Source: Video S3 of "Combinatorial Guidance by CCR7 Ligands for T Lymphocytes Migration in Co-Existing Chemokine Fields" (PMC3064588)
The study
The authors place activated human peripheral blood T cells in a fibronectin-coated, Y-shaped microfluidic channel, expose them to single or superimposed fields of CCL19 and CCL21, two ligands of the receptor CCR7, and track how the cells move. They compare the tracks with a mathematical model.

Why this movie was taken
It tests CCL19 alone, as a 5 nM gradient, a dose chosen as physiological. Single panel of unlabelled cells in greyscale, at 37°C, recorded at 6 frames per min; the printed clock runs from 0 to 39 min. Scale bar 100 µm. The green wedge at the right marks the CCL19 gradient, drawn widest and darkest at the bottom; the blue arrow shows medium flowing right to left. The last frame shows cell tracks on white, colour-coded by the authors: green towards the gradient, red away from it. The heading above the panel is the authors' own verdict, not an observation.

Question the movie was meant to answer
How do T cells move in a 5 nM CCL19 gradient, and does their movement have any preferred direction relative to it?

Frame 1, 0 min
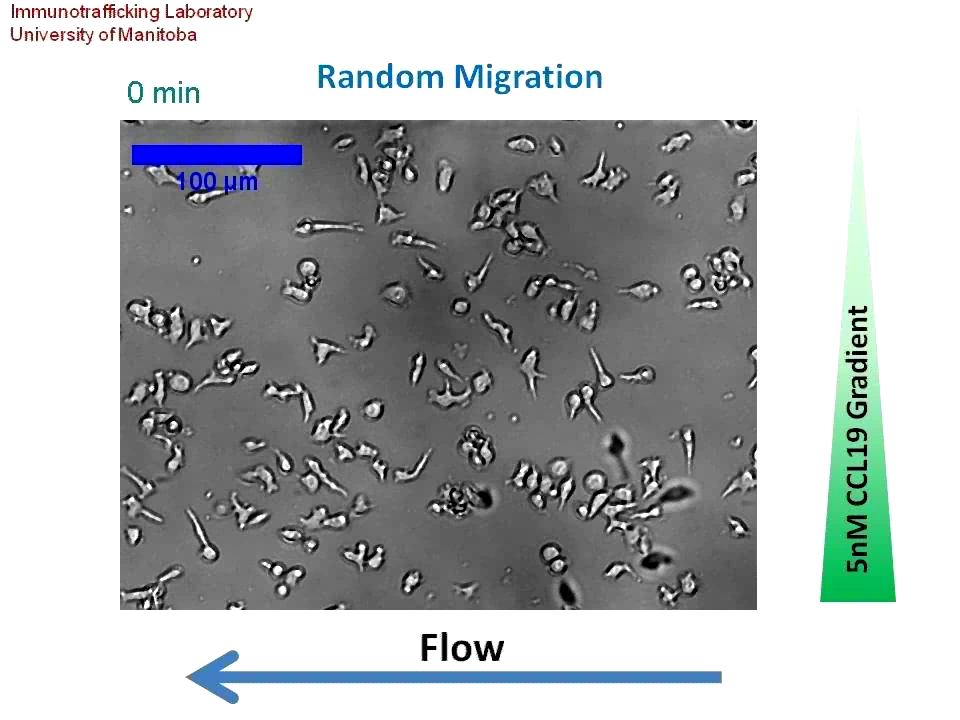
These are activated human T cells settled on fibronectin, which they probably grip through β1 integrins such as α4β1 and α5β1. A crawling T cell pushes out an actin-rich front while myosin II contracts its rear, the uropod, and draws it forward. CCL19 acts through CCR7, a Gi-coupled receptor; if occupancy differs enough between the two ends of a cell, PI3K and Rac signalling can bias the front up the gradient. CCL19 is also known from other work to desensitise and internalise CCR7 strongly, so a cell can be stimulated to move yet read direction poorly. The gradient lies across the flow, so drift downstream can be told apart from chemotaxis. The experiment asks whether 5 nM CCL19 steers the cells or only lets them wander.

At the start, many cells are already polarised, with a broad body and a narrow extension, some about 40 µm long; others are round, and several sit in clumps. The long axes point in many directions, with no common alignment to the gradient or the flow. The machinery for crawling is therefore in place, but one frame cannot show motion, and some thin extensions could be either tails or leading protrusions. The few dark, blurred cells probably lie out of the focal plane.

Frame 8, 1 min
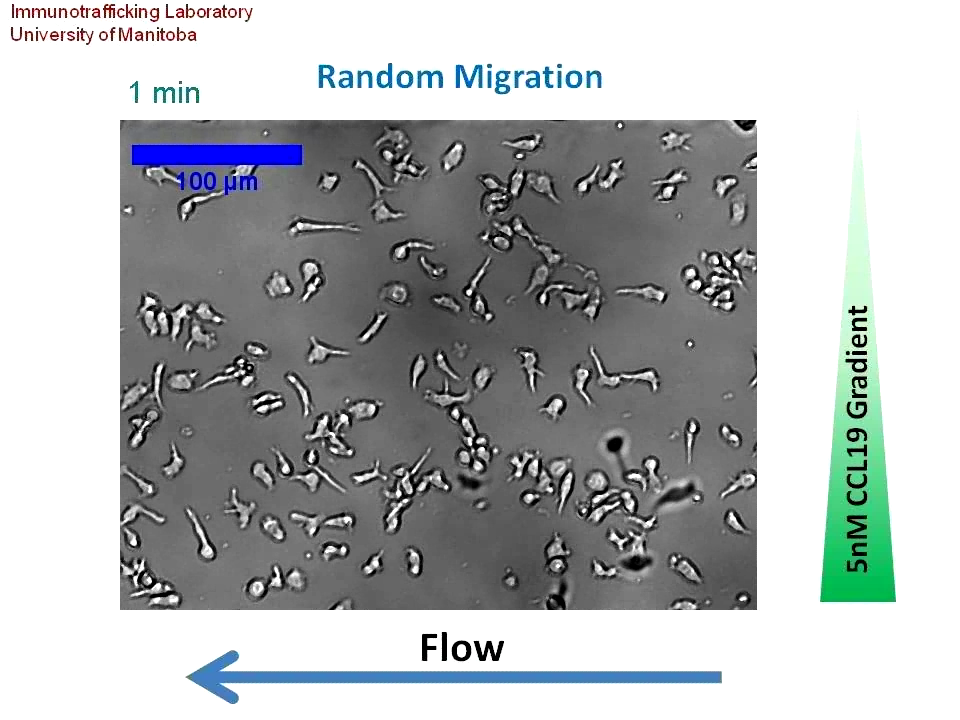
The crawling machinery is running: individual cells move while others stay gripped to the fibronectin. Near the middle, one polarised cell glides steadily about 15 µm toward the low-CCL19 side and slightly downstream, a pace typical of actomyosin-driven T cell crawling. Nearby, a rod-shaped cell stretches the same way, and a round cell elongates, presumably as actin pushes out a front and myosin II gathers at the rear. Several long cells barely shift, so adhesion probably still limits them. These few movers say nothing yet about the whole population.

Flow acts on loosely held cells. A clump below the centre slides some 30 µm downstream within about 20 s, too fast for crawling, then stops beside attached neighbours and its cells spread out. Another cell appears from the medium, holds its place and becomes irregular in shape, suggesting that its integrins have engaged. Such displacements and arrivals should not be counted as chemotaxis.

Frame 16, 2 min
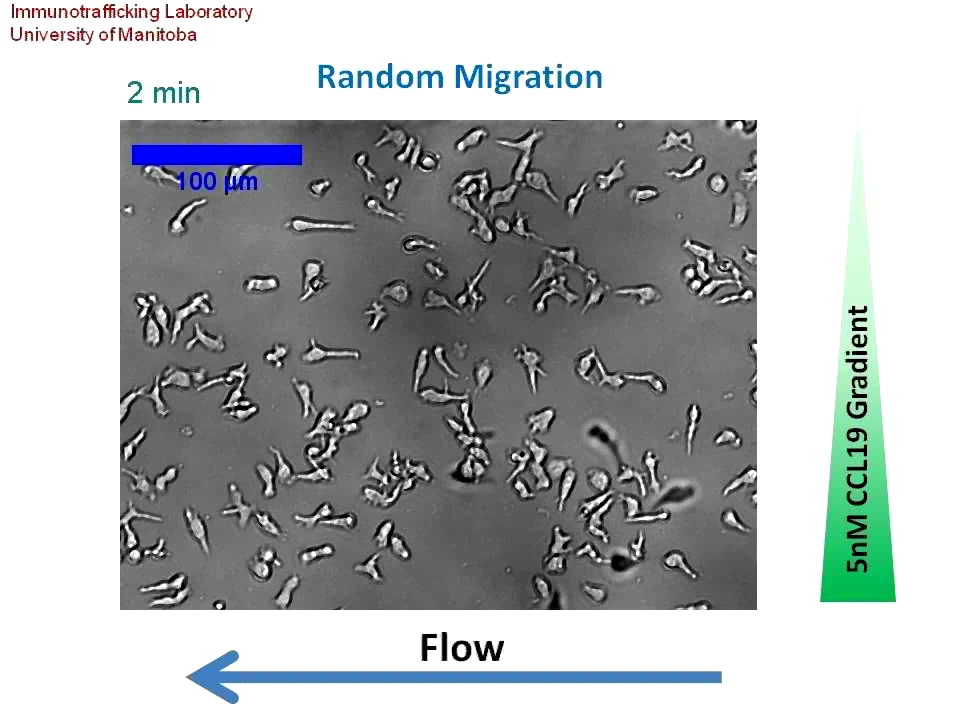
The T cells run the crawling cycle one by one, but their moves do not average out: over this minute about twice as many clear movers shift downstream as upstream, and about twice as many shift toward low CCL19 as toward high. Weakly gripped cells may be yielding to the flow. Individual cells still differ. An elongated cell in the high-CCL19 half moves about 8 µm toward the low side, while a cell left of it shifts a similar distance toward the high side and spreads broadly, presumably as branched actin widens its front. A tripod-shaped form extends and shifts several micrometres upstream, which flow cannot explain.

Shape is as labile as direction. The rod-shaped cell noted earlier does not sustain its elongation; it shortens and sprouts several small protrusions. Several long processes shorten, most clearly one beside the central clumps, consistent with myosin II contraction and adhesion release, though a failed protrusion would look similar. In the clump near the upstream edge, rounded cells become irregular and elongated, probably as their integrins engage fibronectin. A few round cells appear only briefly and vanish, probably carried through by flow.

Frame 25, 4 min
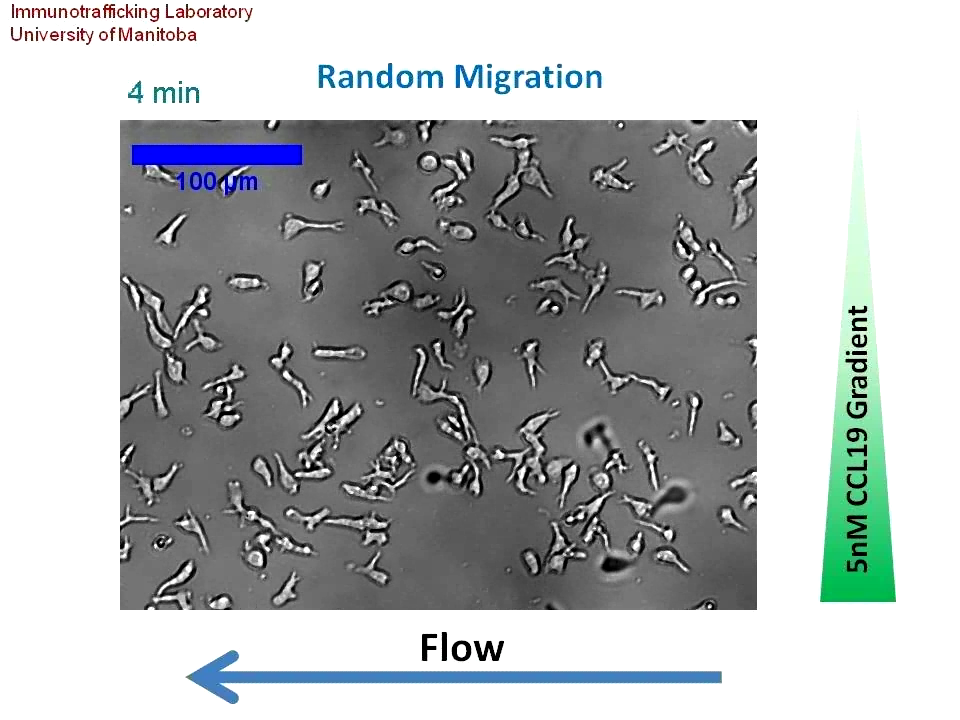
The T cells still explore separately, yet as a population they lean downstream and slightly toward low CCL19: clear movers going with the flow outnumber those going against it about three to one. Drag on loosely held cells may contribute, so the lean need not be steering. Two neighbours show that a thin process can play either role. One cell broadens its body downstream while its narrow tail trails a few micrometres behind. The other withdraws its downstream protrusions, fills out its thin end and shifts about 5 µm upstream, so its front and rear have probably swapped roles as actin assembly and myosin II contraction redistributed.

Movement along the gradient is mixed. Near the middle, a touching pair draws in a long process and moves about 15 µm toward high CCL19, while a tailed cell near the upstream side advances 7–8 µm the other way.

Contacts form and loosen as cells meet and separate. Beside the central clump, a dark, out-of-focus cell stretches straight downstream and ends some 20 µm away, either pulled by flow while still tethered or crawling on another surface.

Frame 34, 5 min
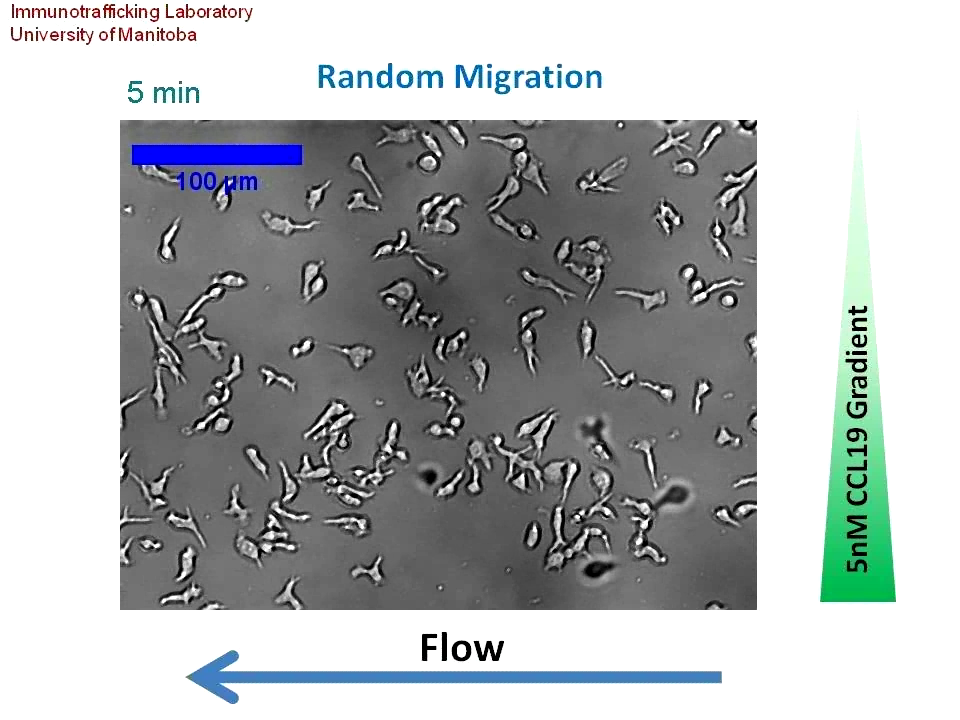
The T cells keep rebuilding their polarity and letting go of neighbours. Headings remain varied, although movers toward low CCL19 and downstream still outnumber the opposite ones about two to one. Downstream of the centre, a rod-shaped cell turns within about half a minute into a broad body facing upstream with a thin tail behind, and its body shifts several micrometres against the flow. Actin growth has probably concentrated at one end while myosin II narrows the other.

Cell contacts are short-lived. A long, bent form beside that cell resolves into two separate cells, so some of the greatest lengths noted earlier may have included touching cells. Near the middle, a cell leaves one neighbour, travels about 15 µm toward high CCL19 and stops beside another. Farther upstream, one cell advances similarly to meet the tripod-shaped cell, while a nearby elongated cell directs its body toward the low side.

The dark cell stretches along the flow to about 25 µm and then draws itself back into a compact body, with little net drift. Such extension and retraction suggest an attached, active cell in another plane rather than passive drift.

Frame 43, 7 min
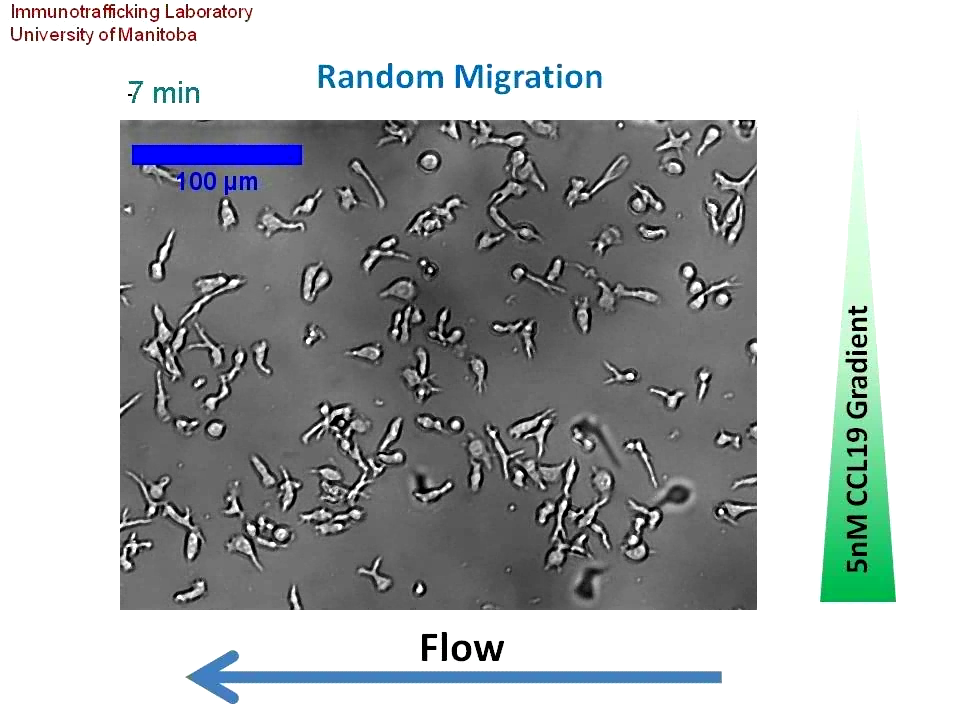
The T cells continue to pair and part, crawling along separate paths. The clump near the upstream side loosens: one member ends up apart on its low-CCL19 side, while another lies toward the high side, against a rod-shaped cell. The neighbouring tripod resolves into a club-shaped cell and a small star-shaped one, so it was probably two touching cells, and the earlier upstream "extension" may partly have been a contact.

Headings still conflict. Downstream of the centre, an elongated cell shortens, turns and moves about 15 µm toward low CCL19. Beside the dark tethered cell, another rounds up, sends out two protrusions and re-elongates, moving about 10 µm downstream and slightly toward high CCL19. Competing actin fronts, one of which wins, could explain that turn.

Motility varies too: a broad, spread cell near the middle barely shifts, and a slender one above it draws in and rounds up, perhaps through myosin II contraction and weakened adhesion.

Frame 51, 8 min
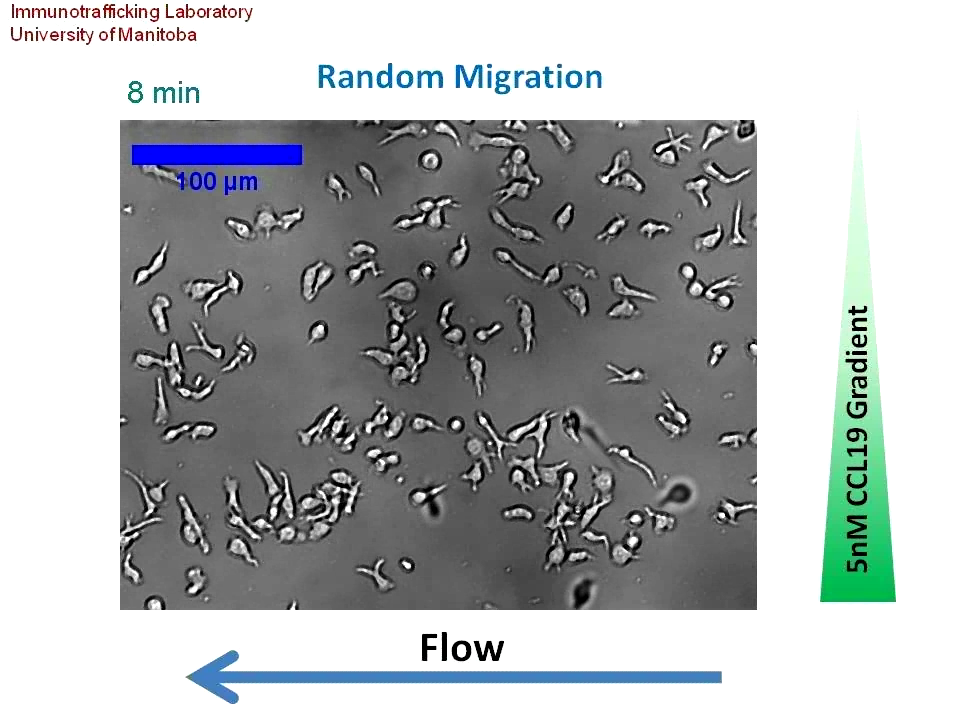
The T cells keep crawling and rearranging their contacts, and neighbours exposed to similar CCL19 levels still choose opposite headings. Upstream of the centre, an oval cell shifts roughly 8 µm toward the low side while the spiky cell beside it moves a similar distance toward the high side. Local actin and adhesion dynamics therefore seem to set direction in such pairs more than CCR7 signalling does, although a weak bias would not show in single pairs.

Flow biases movement without dictating it: clear movers still go downstream about twice as often as upstream. Just above the broad, stationary cell, one cell travels nearly 20 µm downstream, stretching as it goes, whereas a tapered cell below it advances about 8 µm upstream to join neighbours.

Contacts both break and form. A T-shaped form near the middle resolves into two cells, one withdrawing about 14 µm downstream, and the chain bridging the central clumps comes apart. Two isolated round cells near the upstream side hardly move, so motility is uneven across the population.

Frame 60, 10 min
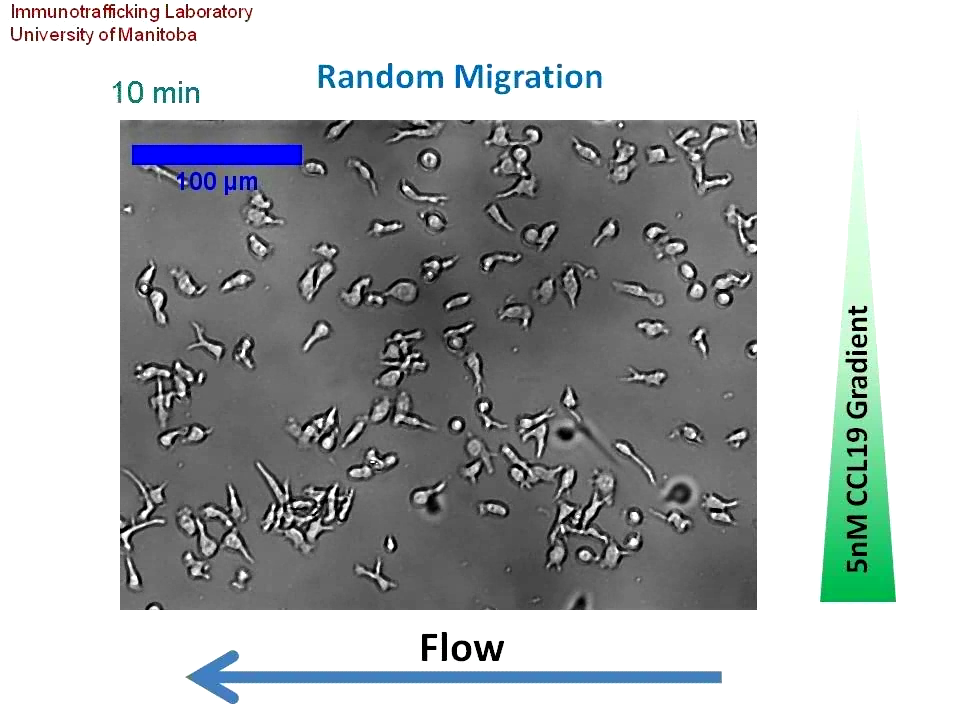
The T cells keep swapping partners as they crawl, and contact seems to pass on no common heading. Near the middle, a round cell holds its place while a rod-shaped neighbour leaves toward low CCL19 and another crawls about 15 µm downstream to dock against it. Such brief adhesions could form and break through surface integrins and actin remodelling, though chance collisions would look similar.

Groups scatter the same way. In the low-CCL19 half, a three-cell chain comes apart: one cell moves about 15 µm downstream, another shifts toward the low side, and a round one stays. Below it, a pair splits, one member heading downstream and the other about 13 µm toward high CCL19.

The broad, stationary cell stays anchored while a small cell slips around its edge to its downstream side. Several of these moves run with the flow. They are gradual, as expected of crawling, but flow may assist weakly attached cells, so this is not evidence of CCL19 guidance.

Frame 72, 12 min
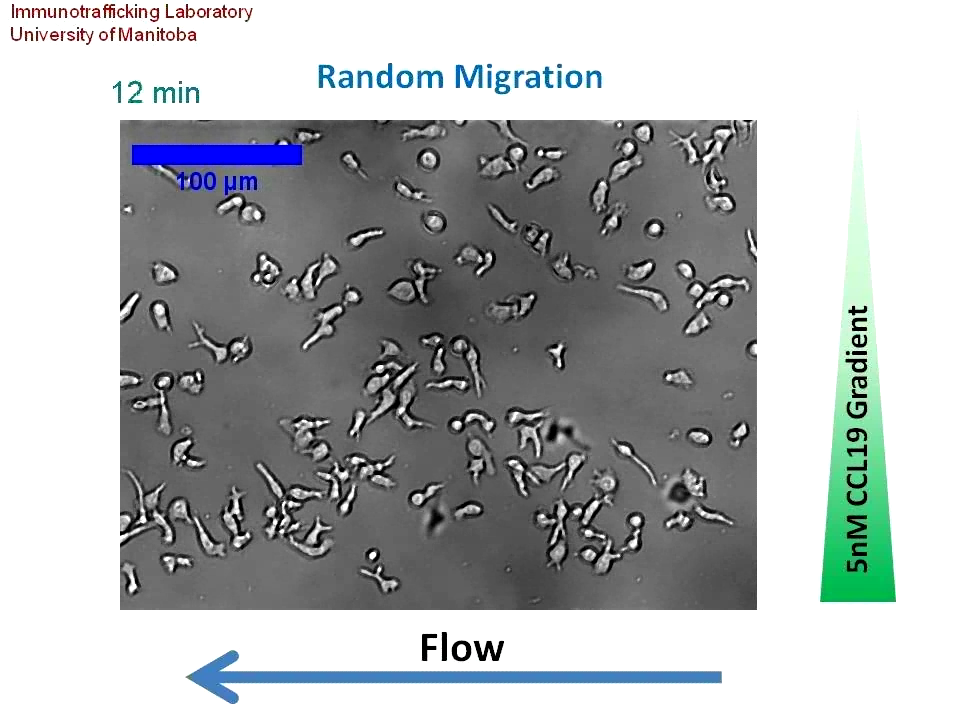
The T cells continue to crawl independently. Most clear movers still drift downstream, but two conspicuous ones run against the flow, so drag alone does not move them. A rod-shaped cell works free of the central clump and moves nearly 20 µm upstream. Nearer the upstream side, a spiky, isolated cell moves about 15–20 µm the same way. Both travel mainly across the gradient, so neither shows clear CCL19 guidance. Their integrins must grip well enough for actomyosin traction to overcome drag. Along the gradient, movers toward high CCL19 now somewhat outnumber those toward low.

The broad, stationary cell loses two neighbours, which travel about 15 µm downstream to a club-shaped cell, while another docks on its upstream side. In the high-CCL19 half, a tight clump opens as one member stretches toward the low side and meets the neighbouring group, while a long rod beside it stays anchored.

Two round cells in the low half remain in place, perhaps unpolarised despite sharing the chemokine field with motile neighbours.

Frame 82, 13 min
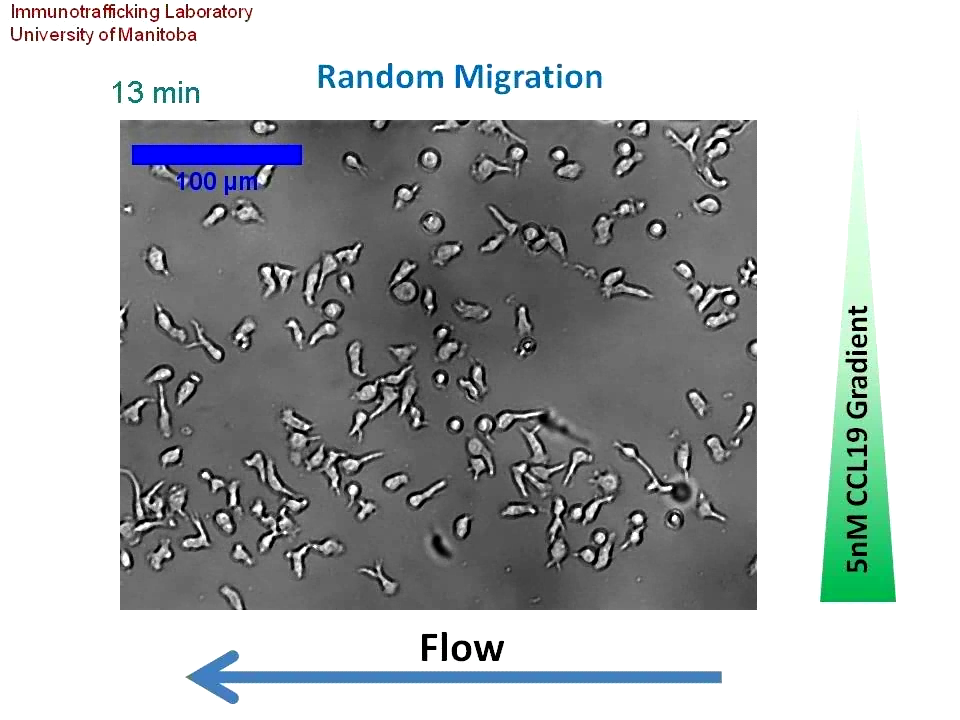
The T cells continue to separate and crawl independently, and this interval's headings along the CCL19 gradient roughly cancel out. In the high-CCL19 half near the downstream edge, an irregular form resolves into two cells: one stays while the other crawls upstream and toward high CCL19. Near the upstream edge, an isolated cell takes a similar path. Conversely, a cell peels off the central clump and moves about 15 µm toward low CCL19 and downstream.

The broad cell that has sat anchored near the middle since the start now draws in its pointed end and becomes a large, smooth sphere in place. It may have lost its adhesions or be rounding up for mitosis, as proliferating T cells do. A dark, out-of-focus cell in the high-CCL19 half has likewise lost its tail and become a disc. Just upstream of the central clump, an upright cell contracts into a small, round form while the rod beside it moves upstream to an anchored cell, so polarity can be lost quickly, perhaps when myosin II contraction outpaces protrusion.

The dark cell that left the central clump shifts about 15 µm across the flow. Drag alone does not explain that.

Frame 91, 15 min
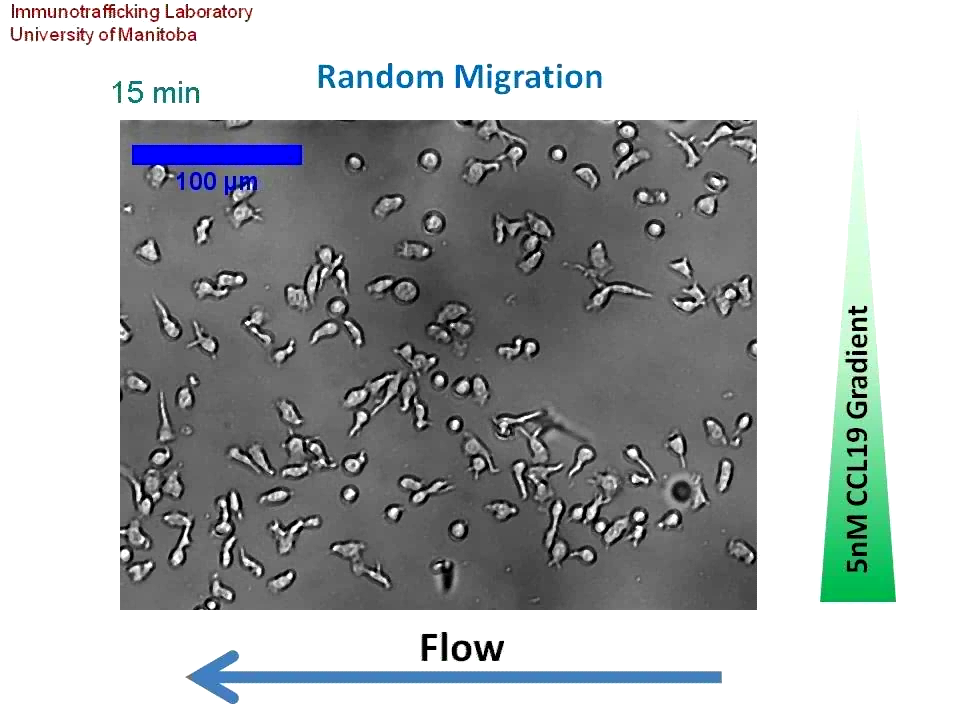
The T cells keep making and dissolving contacts, and CCL19 still gives them no shared heading. Four isolated or loosely attached movers go about 15–20 µm toward high CCL19: a rod-shaped cell in the low half, a cell just upstream of the centre, and two neighbours near the upstream edge. But a cell beside the central clump crawls a similar distance toward the low side, and a long, wavy form farther downstream resolves into two cells that shift that way. These few movers cannot rule out a weak bias.

Cells from split pairs go opposite ways along the flow, so each presumably builds its own actin front. In the clump downstream, one cell draws in its long process, detaches and rounds up, probably through myosin II contraction. Several isolated round cells stay put.

The dark cell moves steadily another 15–20 µm across the flow while its nearest neighbour stays still. This weakens the towing idea; it may be crawling on another surface, out of focus.

